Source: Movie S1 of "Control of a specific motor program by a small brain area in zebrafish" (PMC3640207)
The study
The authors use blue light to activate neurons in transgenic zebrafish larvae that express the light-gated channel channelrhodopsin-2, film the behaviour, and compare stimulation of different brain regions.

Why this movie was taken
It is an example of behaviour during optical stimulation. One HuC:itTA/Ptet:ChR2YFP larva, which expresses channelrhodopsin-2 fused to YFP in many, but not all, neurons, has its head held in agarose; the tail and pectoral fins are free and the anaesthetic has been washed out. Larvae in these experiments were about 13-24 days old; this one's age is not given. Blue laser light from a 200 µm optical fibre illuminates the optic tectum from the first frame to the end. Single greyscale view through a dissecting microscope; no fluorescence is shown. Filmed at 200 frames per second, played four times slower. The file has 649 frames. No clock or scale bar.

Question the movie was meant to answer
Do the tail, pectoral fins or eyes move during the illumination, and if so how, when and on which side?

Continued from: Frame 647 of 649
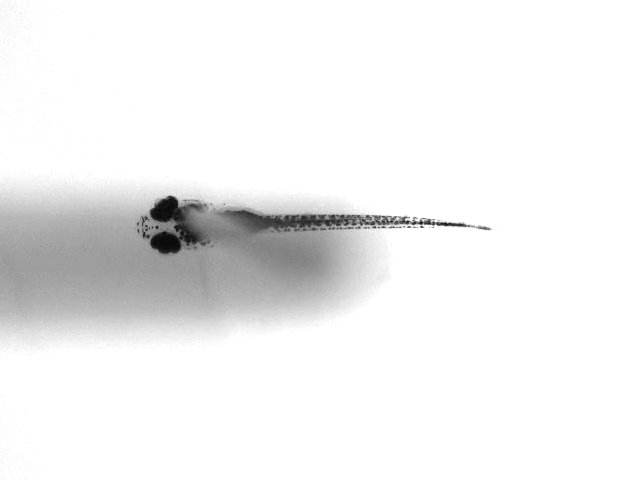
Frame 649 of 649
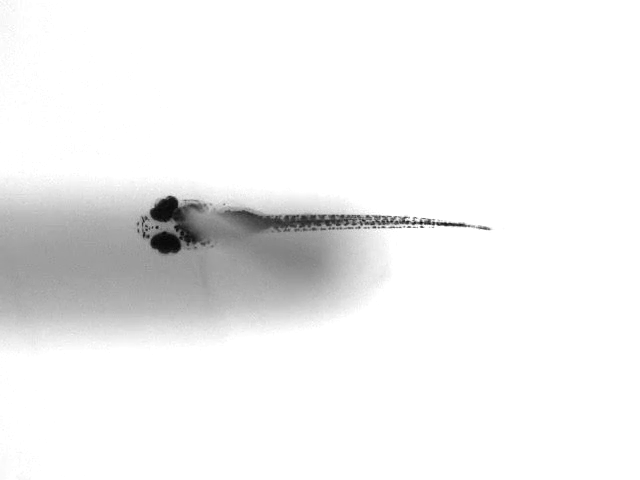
The larva does not visibly change: its tail stays almost straight, with the tip slightly left, the pectoral fins stay folded, and the eyes hold their nasal rotation. If images are duplicated, this interval is only about 5 ms, too short to show further creep or to say whether the tail has reached its resting posture.

The movie therefore ends with the trunk and fin motor circuits quiet under continuing tectal light: one bout of repeated leftward tail bends with both pectoral fins beating, and a lasting, unequal eye convergence led by the right eye. Because the light never goes off, the film cannot show whether darkness would let the eyes diverge or a dark interval would restore the tail response, as recovery of ChR2 from desensitisation or of adapted tectal and downstream circuits might allow. Nor can it show why the bends favoured the left; uneven illumination, patchy ChR2 expression or the larva's own bias are all possible.

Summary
The optic tectum normally turns visual input into commands for brainstem neurons, which recruit spinal, fin and eye motor circuits. Here blue light probably opens ChR2-YFP in tectal neurons and passing axons. Assuming duplicated images, the film spans about 1.6 s. After about 80 ms both pectoral fins abduct together (frame 33); the tail begins to curl left at about 110 ms (frame 45); and from about 125 to 155 ms (frames 51–63) the right eye rotates roughly 10° toward the nose, while the left eye drifts nasally more slowly. The tail then repeats left bends at about 20 Hz, mostly as head-to-tail waves, and the fins beat in unison at about 42 Hz. Tail beats weaken, skip once near 265–285, and end near 0.8 s (frames 321–329) with the fins. The tail never swings fully right, so recoil, relaxation or weak right contractions must reopen it. For the last 0.8 s tail and fins are quiet under light, but the eyes stay converged. One-sided bends, fins in unison and convergence together resemble a hunting J-turn.

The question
All three move. Tail: repeated bends to the larva's left, assuming a dorsal view, from about frame 45 to 329, with curl peaks near 65, 95, 115, 131, 153, 170, 187, 210, 237, 256, 293 and 313, then only slow straightening. Pectoral fins: both sides, from frame 33 to about 327, nearly always together, about two strokes per tail bend. Eyes: the right turns nasally by roughly 10° at frames 51–63, probably with a further step of about 2° near 149; the left turns nasally by about 5°, gradually, until about 340. Both hold this to the end, while the head pigment does not move. Angles are approximate at this resolution. Without a light-off period, causation is unproven.

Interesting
1. The eyes stay converged after tail and fins stop under constant light. Drive to locomotion may fade or be ended downstream while oculomotor drive, or gaze-holding, continues. This weakens ChR2 desensitisation as the only cause. The persistence is clear, its cause unknown. Record tectal and oculomotor activity through light offset.

2. Convergence is unequal: the right eye, opposite the tail bends, leads. First hunting swims show strong convergence of the eye opposite the prey and partial convergence of the other (PMC3650304), so the light may mimic a target on the left. Pretectal hunting neurons send axons to the tectum, and ablating them prevented hunting evoked by rostral tectal stimulation (PMC6783268), so passing axons could contribute. Illuminate each tectal lobe separately, with and without pretectal ablation.

3. The fins beat at about twice the tail rate and continue through the skipped tail beat. Fin and trunk rhythms may share a start and stop command but have separate generators. Fins in unison are known from J-turns (PMC3281131). I am confident of the timing on the right, less of stroke size on the left, where the fin mark is faint. Record fin and trunk motor nerves together.

